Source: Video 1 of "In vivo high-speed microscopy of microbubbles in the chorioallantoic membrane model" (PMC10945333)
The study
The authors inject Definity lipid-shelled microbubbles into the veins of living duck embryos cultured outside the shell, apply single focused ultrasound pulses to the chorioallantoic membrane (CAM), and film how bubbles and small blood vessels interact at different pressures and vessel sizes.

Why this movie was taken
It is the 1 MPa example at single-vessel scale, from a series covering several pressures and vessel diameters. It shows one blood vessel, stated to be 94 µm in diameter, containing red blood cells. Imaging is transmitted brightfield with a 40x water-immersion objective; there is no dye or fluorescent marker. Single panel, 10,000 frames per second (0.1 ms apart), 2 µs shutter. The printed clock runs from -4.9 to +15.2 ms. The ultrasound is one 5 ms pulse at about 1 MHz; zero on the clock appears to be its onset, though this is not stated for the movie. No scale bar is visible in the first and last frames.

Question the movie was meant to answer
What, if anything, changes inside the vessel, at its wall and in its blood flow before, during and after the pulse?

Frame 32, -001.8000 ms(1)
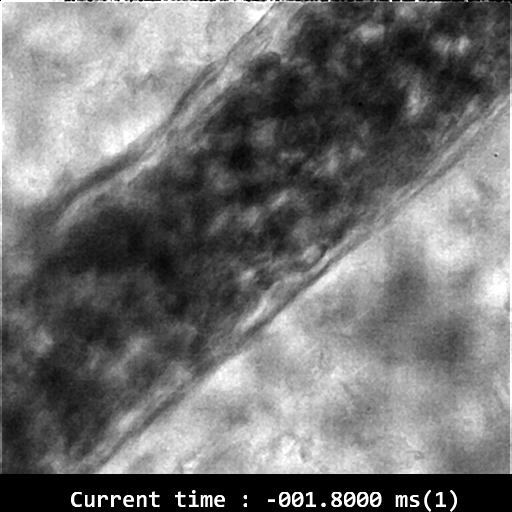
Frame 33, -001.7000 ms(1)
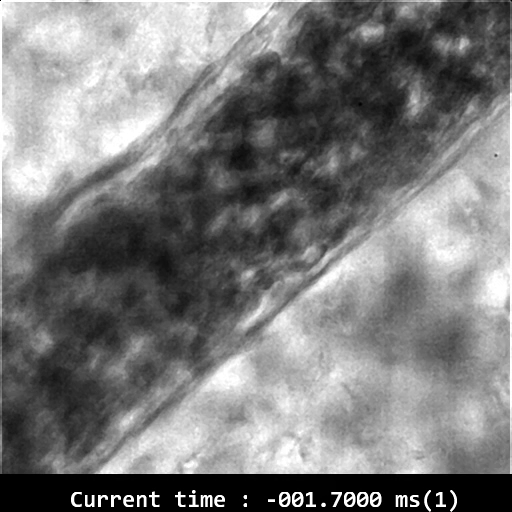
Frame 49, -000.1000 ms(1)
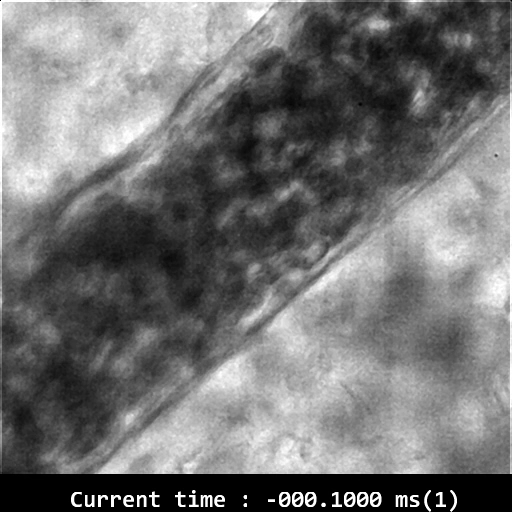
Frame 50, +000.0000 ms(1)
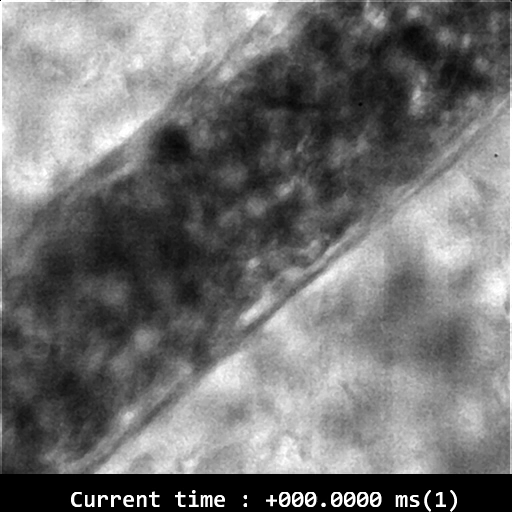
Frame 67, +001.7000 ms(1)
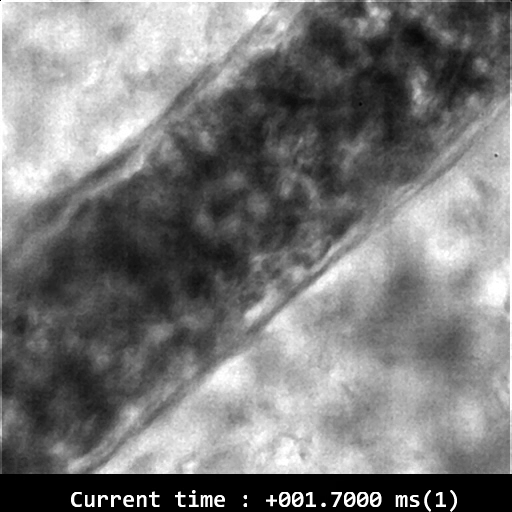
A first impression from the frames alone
A large dark body appears exactly at a pre-existing wall bend for about one frame, then vanishes. Seen: at clock 0.0 a round, very dark body about 14 µm across lies over the pale inner strip of the upper wall, where only wall strands and plasma were visible 0.1 ms earlier. My notes record it gone by 0.1 ms, and it is absent at 0.2 ms. Known: flow at 2 to 3 mm/s moves cells only about 0.3 µm per frame, and gas deflects light strongly. Inference: it is driven Definity gas, single or merged. Its match with the bend is not explained by the background. The bubble may have been lodged or adherent there, been pushed there by radiation force, or lain inside or above the wall rather than in the lumen. The bend may also mark a compliant or branching point that traps bubbles.

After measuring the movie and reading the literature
Bubble flashes beside vessel-wall bend at ultrasound onset
When the ultrasound starts, a dark body about 15 micrometres wide, almost certainly a gas bubble, appears for one frame against the inner side of a vessel wall and vanishes; the paper already shows and labels it, and its closeness to a bend in the wall is a single case that may be chance.

The decisive tests for a bend effect could not be run: there is no bubble-free pulse, no labelled shell, no faster film of the onset, and no blind map of sites. The four other movies I opened give two weak hints (S4, S5), one contrary case (S2) and one unusable site at the frame edge (S3). The bend claim is therefore left as one event in one vessel.

The dark body itself is real, 1 of 1 pulse. In the frame at clock 0.0 a round object about 14-15 µm across sits against the inner side of the upper wall. It is absent 0.1 ms earlier and gone 0.1 ms later. Centre grey runs 105, 106, 12, 54, 63 over frames 48-52. The darkening, about 106 levels, is more than ten times that of codec refreshes. It is not uniquely dark: some blood in the same field is as dark.

Gas is inferred, not seen directly. For it are the sudden onset, the one-frame life, a tissue jolt of about 4 px, and similar or larger bodies at or just after onset in 4 of 4 other movies. Blood near the site also converges on it in the next frame: after subtracting wall motion, about 4 px forward on the upstream side and 1.4-1.8 px backward in the two nearest patches. Further downstream the apparent reversal nearly equals the vessel's own shift, so it is not evidence.

The paper has this already. Fig. 2A prints the same frame, stars it as bubble activation and draws converging flow; Methods define activation as the sudden appearance of visibly large bubbles.

What is left is the bend. It is present from the first frame, and the body lies within about 20 µm of it; 'exactly' is too strong, because the wall edge cannot be traced there. A wall-side body would fall that close about one time in five by my estimate. The paper reports 40-50% of events near bifurcations (legend) and suggests trapping or slowing there, so a geometric preference is a known idea. I see no branch at this bend. Adhesion, transport by radiation force, and depth remain untested.

A lasting darkening of the pale wall strip is not specific to the site, since three of four control boxes darken as well. Where traceable, both walls shift together with little diameter change, as the caption's 'minimal interaction' suggests.

Verdict: observation confirmed; driven gas likely and already published; bend link unproven and probably coincidence.

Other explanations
1. The bend, or an unseen branch there, traps or slows bubbles: about 0.15. For: the source paper's excess of events near bifurcations; weak hints in 2 of 4 movies. Against: no branch seen at this bend; S2; n=1 here. Untested.
2. A free bubble was pushed sideways to the wall within the first 0.1 ms: about 0.2 as a contributing step. For: the paper says activated bubbles may translate towards the wall. Against: the paper states the radiation force is mainly downward; no intermediate frame. Untested.
3. Adherent or lodged before the pulse: about 0.1. Against: no stationary compact object recognisable in frames 46-49, by eye only; a 1-3 µm bubble beside red cells would be missed, and no detection test for one was made.
4. Inside, above or below the wall: about 0.1. The image is a projection. The wall-corrected blood convergence favours the lumen.
5. Red-cell clump, focus change or codec artefact: under 0.05. The change is local, one frame, and over ten times the codec effect; but equal darkness elsewhere in blood means darkness alone does not exclude cells.
These overlap and do not sum to one.

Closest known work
Nearest: PMC10945333 (source, opened): the same event in the same frame, labelled bubble activation and collapse; also event clustering near bifurcations. Left as new: only the remark that this one body lies near a bend, 1 event, untested.
PMC9800738 (opened, passages): in tumour vessels dye leakage often occurred near bifurcations; leakage not bubbles, branches not bends.
PMC11798480 (opened, passages): driven bubbles in brain-slice microvessels expand, collapse, coalesce and move tissue; smaller vessels, up to 10 million fps, no bend mapping in passages read.
PMC7605868 (opened, passages): a bubble indents a gel wall under radiation force and may start close to but not touching it; a phantom.
PMC10405856 (not opened; search abstract only): review of vascular shutdown.
Six searches found no paper mapping activation sites to wall bends; the searches match titles and abstracts only.

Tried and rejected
The first rotated crop missed the upper wall and body (redone). The automatic bend fit failed because the wall edge is faint across the bend, so bend position is a range. Patch matching from 49 to 50 is unreliable near the site. Automatic darkest-point markers landed on other dark blood in S1 and off-target in S4, so sites were read by eye. The S4 site from Fig. 2D is approximate. The idea of a lasting, site-specific loss of the pale wall strip is dropped: three of four control boxes darken too. Raw downstream flow reversal is dropped as evidence: it nearly equals the wall's own shift. No statistical test of the bend link was made on so few post hoc events.

